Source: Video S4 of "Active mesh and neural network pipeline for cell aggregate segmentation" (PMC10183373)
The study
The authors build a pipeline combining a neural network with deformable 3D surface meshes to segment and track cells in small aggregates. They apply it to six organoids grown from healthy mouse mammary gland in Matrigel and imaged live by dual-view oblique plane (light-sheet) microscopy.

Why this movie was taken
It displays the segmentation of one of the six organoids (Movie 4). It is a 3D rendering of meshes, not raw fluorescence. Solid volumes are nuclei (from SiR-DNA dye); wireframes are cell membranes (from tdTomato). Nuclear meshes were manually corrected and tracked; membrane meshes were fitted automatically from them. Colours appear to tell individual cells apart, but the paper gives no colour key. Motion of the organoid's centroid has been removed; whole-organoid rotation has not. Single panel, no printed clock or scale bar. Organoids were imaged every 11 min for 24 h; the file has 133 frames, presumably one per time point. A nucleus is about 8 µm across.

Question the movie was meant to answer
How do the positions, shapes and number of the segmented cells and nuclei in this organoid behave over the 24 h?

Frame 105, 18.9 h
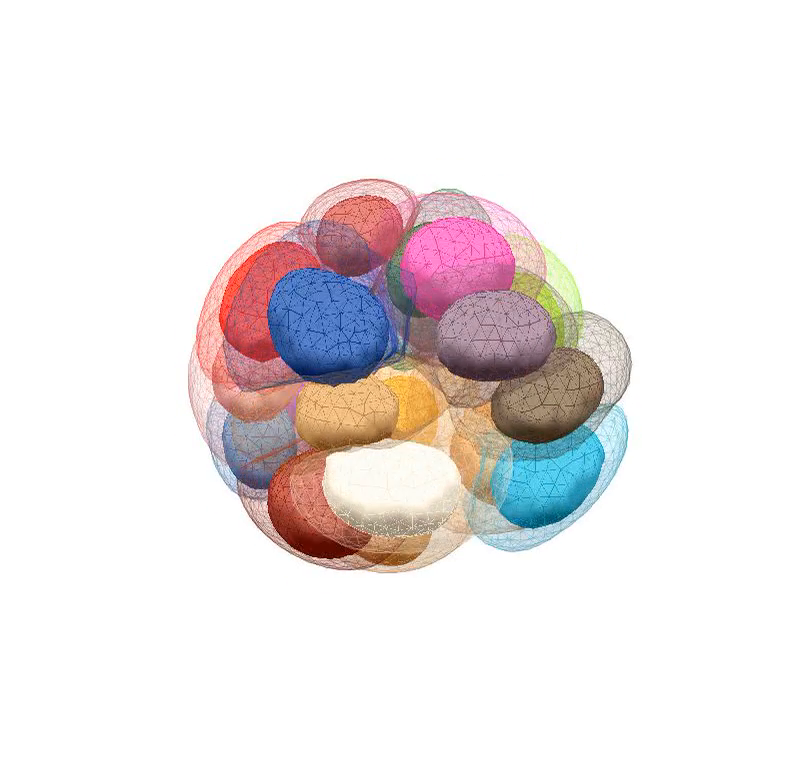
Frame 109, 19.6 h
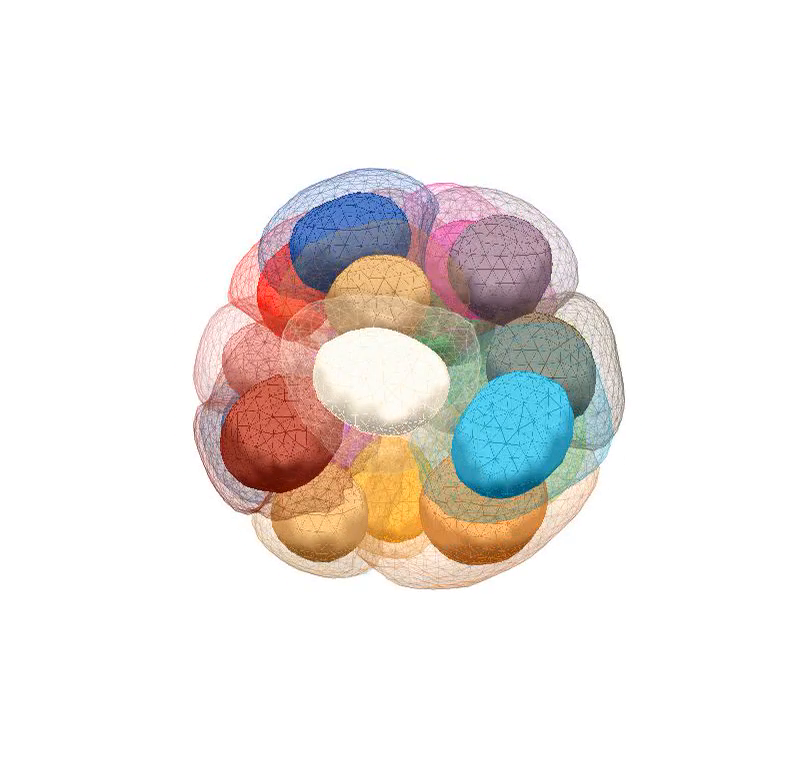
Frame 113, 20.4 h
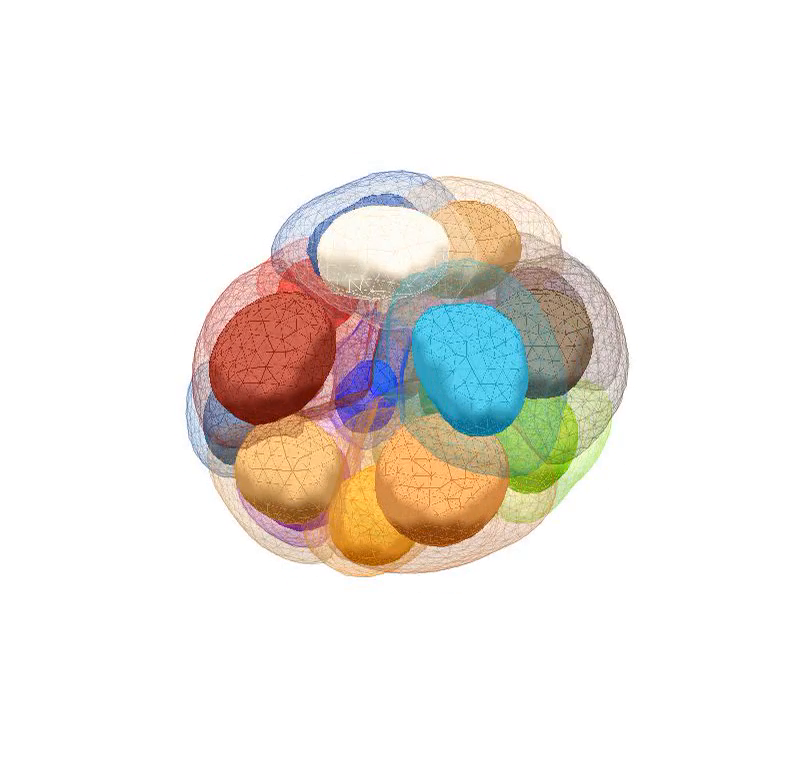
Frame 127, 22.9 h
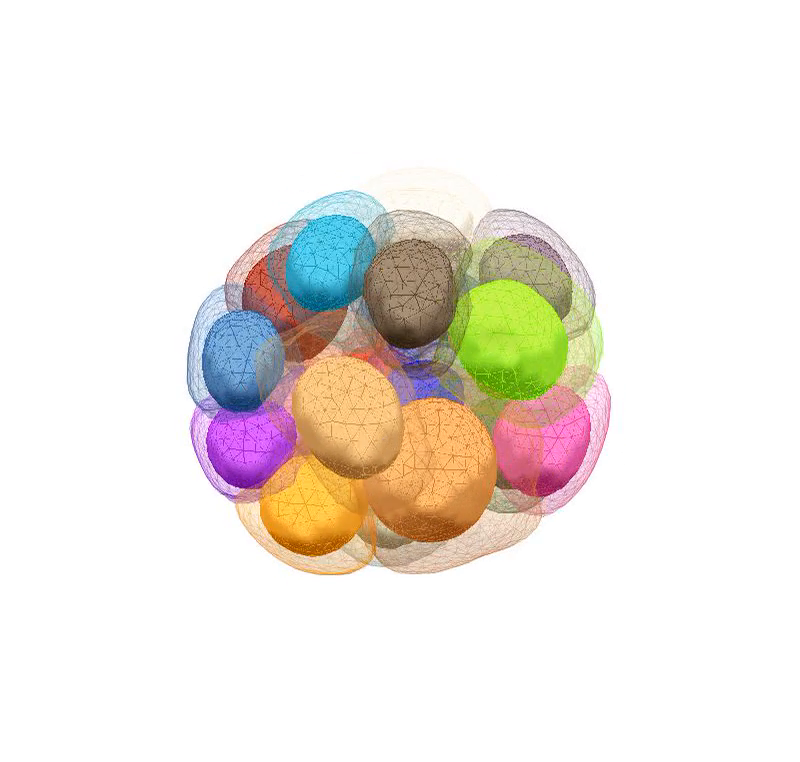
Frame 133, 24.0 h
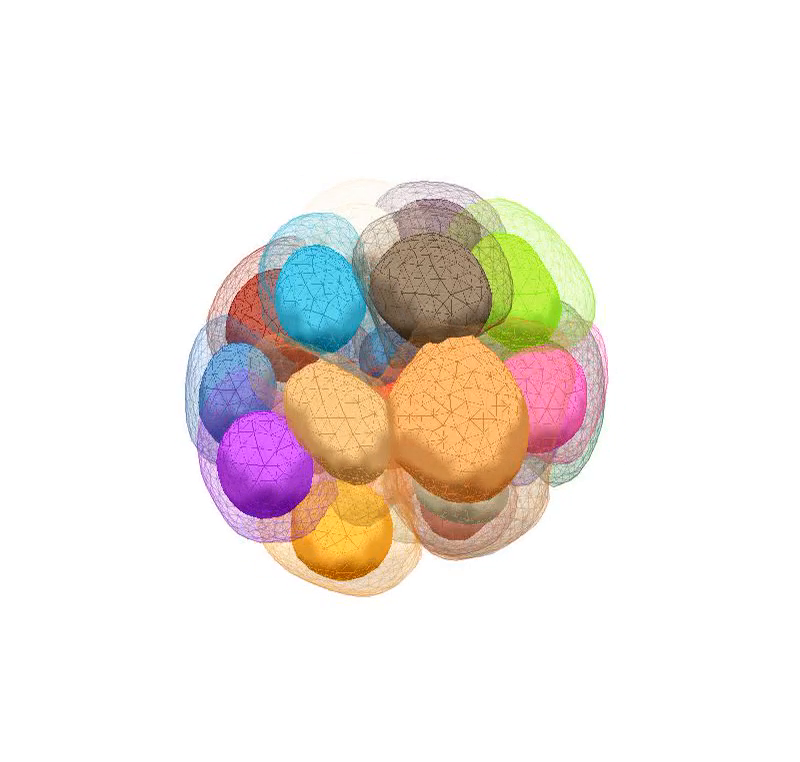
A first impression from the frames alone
A surface cell crosses the interior and comes out somewhere else within about 4 h. Seen: the nucleus that crossed the front near 16 h stops sinking at about 19.8 h. It stays near the centre through the front gap (20.4-22.9 h) while front nuclei rise past it and others sink behind. It leaves the gap by about 23.8 h, and with whole-cluster turning removed it reaches the far-side rim by 24 h. Known: cells inside mammary organoids that lose matrix contact can sort inward, take luminal fate or die. Inference: inner and outer positions are exchangeable here, and an interior stay of about 3 h need not end in death or a permanent inner identity. Crowding, weakened matrix grip or pulling by neighbours could drive it.

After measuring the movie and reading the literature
Surface cell dips through organoid core and resurfaces
In one 20-cell mouse mammary organoid, the nucleus of one surface cell moved to the middle and came out between different neighbours within about five hours, without dividing or dying, while one neighbouring surface nucleus sank inward.

Three tests the biology needs could not be run: raw membrane signal for loss of matrix contact, the original 3D tracks to exclude an identity swap, and paired measurement in the other five organoids. The claim is therefore about nuclear position, in one organoid.

The question was whether a surface cell of this 20-cell mammary organoid really passes through the interior or only seems to, because a rotating cluster was seen from one side. Video S10 shows the same organoid in the same colours from another direction, with rotation followed.

In S4 the blue nucleus crosses the front at about 16 h, goes over the top, and at frames 110-128 hangs in the gap between front nuclei near the centre. In S10 it lies on the right rim until about frame 109, slides beneath the red cell, stays covered at 117-126, and comes out between steel-blue and salmon at 128-133. Triangulation gives 135, 84 and 31 px from the centre at frames 104, 113 and 117, then 103 at 128; outer controls give 131-192. At 130 and 133 its projected distance alone is 143-148 px, so it is outer again. Against this, the best fits at 121 and 125 are 126 and 147 px. The views are then nearly opposite, depth is undetermined, and only the two-sided occlusion speaks for an interior position.

So 1 of 20 cells makes a complete trip. Two further nuclei were measured, not a screen of all. Red sinks as blue leaves, from 156-169 px to 28 px at frame 133. Salmon goes from the surface at frame 10 to 51 px at frame 19 and re-emerges by frames 34-40, on weaker fits. Cell number is constant. That the core is a small slot traded between cells is inference from one handover.

A tracking swap is unlikely: motion is gradual, and the blue membrane mesh reaches the exit before the nucleus.

The interpretation is partly supported. Nuclear positions are exchangeable here, and this stay did not end in death before the movie stops, half an hour after surfacing. But the blue mesh keeps thin extensions toward the surface, and membrane meshes were uncorrected. Fate, adhesion and driving force were not measured.

The source paper reports velocity, cell number and one track of another cell. The nearest paper opened, PMC10903482, covers rotation and collective migration of mammary cells; what is left as new is the round trip. Inner-to-surface intercalation in mammary tissue is recalled, not checked. I rate this a new case of a known kind.

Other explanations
1. Constant radius on the far surface (about 4%): against it, S10 shows other cells covering blue from the other side, and 31 px at 117; for it, only the unstable fits at 121 and 125.
2. Identity swap in manual tracking (about 8%): motion is gradual in both views; the fastest stretch, 128-130 (about 60 px, roughly 0.2 µm/min), is inside the published velocity range (Fig. 7A); the blue membrane reaches the exit at 126-128 before the nucleus. Raw images are not available, so not excluded. The colour tracker often picks other bluish cells, so continuity rests partly on eye.
3. The same nuclear trip inside a tall cell that keeps an outer foot (about 30% as a description of the same event): supported by the tail and strip at 113-117; cannot be settled from uncorrected meshes.
4. Rendering or splice artefact (about 1%): frame differences smooth, no duplicates.
5. Imperfect rotation following in S10 (about 2%): cannot make other cells cover blue in both views.

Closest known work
PMC10903482 (opened, keyword passages) is the nearest paper opened: human mammary organoids in collagen with rotating alveoli, collective back-and-forth migration and single-cell tracks. Same: mobile, rotating mammary cells. Left as new: one nucleus followed from surface to core and back in a small mouse organoid. 
PMC10112963 (abstract only): mammary cell tracking at bifurcations; about speed near a cleft. 
PMC4686989 (abstract only): model of coherent rotation of confined sheets; no inner layer. 
Recalled, not found or opened, leads only: radial intercalation in mammary duct elongation (Neumann, Ewald), coherent angular motion of acini (Tanner), self-sorting of mammary aggregates (Cerchiari). They suggest that inner-outer movement is a known kind of behaviour.

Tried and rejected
Unconstrained triangulation gave impossible control depths in some frames (cyan behind although seen in front) and was replaced by a constrained fit. Frames 121 and 125 were not used for radius because depth is undetermined; their best fits (126, 147 px) go against an interior position and are reported. Colour-blob tracking mixes blue with steel-blue and violet overlaps. Crossings in other organoids were looked for by eye and not claimed. A claim that inner position does not commit a cell was dropped: fate was not imaged.

